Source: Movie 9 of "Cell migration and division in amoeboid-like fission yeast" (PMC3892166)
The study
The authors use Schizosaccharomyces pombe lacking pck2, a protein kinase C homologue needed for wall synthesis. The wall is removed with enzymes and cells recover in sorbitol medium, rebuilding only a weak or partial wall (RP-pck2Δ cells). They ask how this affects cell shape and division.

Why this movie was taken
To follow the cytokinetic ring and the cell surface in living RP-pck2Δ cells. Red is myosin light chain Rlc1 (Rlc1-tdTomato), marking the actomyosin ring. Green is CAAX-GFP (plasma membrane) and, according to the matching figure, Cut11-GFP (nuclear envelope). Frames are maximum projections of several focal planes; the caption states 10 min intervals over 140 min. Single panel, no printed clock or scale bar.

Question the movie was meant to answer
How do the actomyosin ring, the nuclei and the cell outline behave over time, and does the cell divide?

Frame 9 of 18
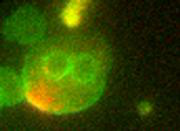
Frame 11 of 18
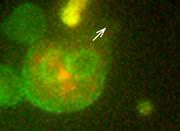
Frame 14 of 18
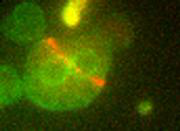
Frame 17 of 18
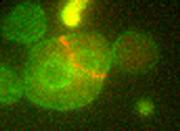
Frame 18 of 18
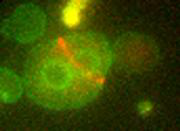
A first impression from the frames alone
The two nuclei look similar in size early on but clearly unequal late, with the larger one in the larger territory. Frames: in frames 1-9 the two Cut11-like outlines are of similar diameter. By frames 15-18 the nucleus in the larger territory has a wide, crisp outline, and the one on the protrusion side is roughly a quarter to a third narrower by eye. Established: in other work on fission yeast, nuclear size scales with the cytoplasm around each nucleus. Inference: once the second ring splits the cell unequally, each nucleus may be adjusting to its own share of cytoplasm although no septum is visible. That would mean the cytoplasm is already functionally divided, or that size control is very local. The notes follow nuclear position but not size. Focus or a nucleus lying partly out of plane could also make one look small.

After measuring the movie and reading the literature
Two nuclei differ slightly, not strikingly, in size
In the one wall-deficient yeast cell filmed, one of two nuclei measures about 6-8% narrower in the second half of the movie, far less than it looks by eye, and the difference does not follow the new ring, so the movie does not show each nucleus adjusting to its own side.

In this fission yeast cell with a defective wall, two nuclei sit side by side while one actomyosin ring slides and collapses and a second forms between them. The first reader saw equal nuclei become clearly unequal and suggested that each adjusts to its own share of cytoplasm. The tests that would settle this, 3D nuclear volumes and exchange across the ring, cannot be run on a projected movie of one cell.

Fig. 4A shows the same cell and fixes the timing at 10 min per frame. With three ways of measuring the envelopes, the right nucleus is smaller in 9 of 9 frames from frame 10, with a mean diameter ratio of 0.92-0.94; in frames 1-9 it is 0.99-1.00 if two blurred frames are left out. A narrowing of a quarter to a third is found in 0 of frames 15-18, although the ellipse fit recovers one in synthetic images. The change over time is itself fragile: with the two blurred frames kept, a constant ratio is the best model for all three estimators.

When a change is fitted, it is mainly a wider left nucleus, and it does not track the ring. The best step is at frame 10-11, and a step at frame 12, where a continuous ring can first be traced, fits worse; for the ellipse fit a gradual drift is equally good. Afterwards the ratio is flat while the estimated right-side share falls from about 0.45 to 0.19-0.24. Against that share the three estimators give rho of 0.07, 0.56 and -0.36, none significant with seven frames. Full scaling would predict ratios of 0.62-0.77. A slow response remains possible, since nuclear size correction generally takes about a cell cycle. In projection the ring also overlaps the right nucleus late, which plausibly makes it look fainter and narrower.

The other movies could not test the claim. In Movie 8, before any ring lies between them, the two nuclei gave ratios of 0.87-1.05, so this level of difference occurs without a dividing ring.

The paper shows this cell, but I found no mention of nuclear size in the text read or in Figs 3-6, S3 and S4. Nuclei scaling with local cytoplasm in multinucleate fission yeast is already known (reviewed in PMC6820586), as is correction after unequal division (PMC6899009, PMC9410708). At most this is a weak case of a known kind. That the cytoplasm is divided is an untested inference, and not supported here.

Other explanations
1. Local N/C scaling to the territory made by the second ring, cytoplasm functionally divided (about 7%). For: right sign in 9/9 late frames; the rim ratio tends to follow the right-side share (rho 0.56, n=7, p=0.19). Against: ellipse rho 0.07 (p=0.88), outer -0.36 (p=0.43); starts before the ring line; full scaling predicts 0.62-0.77 in frames 14-18, while single measured ratios there are 0.89-1.00. A slow response is not excluded: N/C correction generally takes about one cell cycle. Territory assumes an ellipsoidal cell.

2. Local scaling to unequal surrounding cytoplasm without a partition (about 13%). For: known in multinucleate S. pombe; nearest-nucleus split gives the right nucleus 0.43-0.49 in frames 10-18. Against: it was already 0.44-0.53 in frames 1-9 (crude mask).

3. Focus, tilt, stack coverage or fit noise, with no real change (about 20%). For: neighbour texture is softest around frames 10-11 and 16 (3.74, 3.38, 3.52 against 4.2-4.9 in frames 1-9); the constant model wins with all frames; similar spread in Movie 8. Against: at frame 17 texture recovers (5.62) and the ratio is still 0.91-0.98; sign constant in 9/9 frames. No z-stack to decide.

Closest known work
Nearest opened: PMC6820586 (passages), a review of Neumann and Nurse 2007: in multinucleate S. pombe nuclear volume followed the local surrounding cytoplasm, and nuclei with less cytoplasm grew slower. Same: several nuclei in one cytoplasm. Differs: no mention, in the passage read, of a ring as a boundary. Left as new: only whether an unclosed ring can act as that boundary, which this movie does not show.
Neumann and Nurse 2007 (PMC2064510 tried): not in the open collection.
PMC6899009 (opened): after asymmetric pom1-delta division N/C ratios correct, generally within one cell cycle. Differs: complete cell division.
PMC9410708 (opened, passages): osmotic model; equal nuclei in unequal pom1-delta daughters. Differs: complete division, 3D volumes.
PMC3892166 (opened): source; no nuclear sizes found.

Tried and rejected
Straight-line ring split: the side test flipped at frames 16-17, replaced by a traced curved ring. Threshold cell masks included halo and cut corners; rough guide only. Circle-only fits were unstable at frame 15 (0.82 against 1.00 for ellipse). First Movie 8 fit crashed; redone with success in frames 1-8. Synthetic test used assumed noise and the ellipse fit only. The 0.25 red-subtraction factor is arbitrary. Movie 11 too noisy to rank nuclei. No repeated frames and almost no green saturation over the nuclei. Not runnable: 3D volumes, photobleaching across the ring.

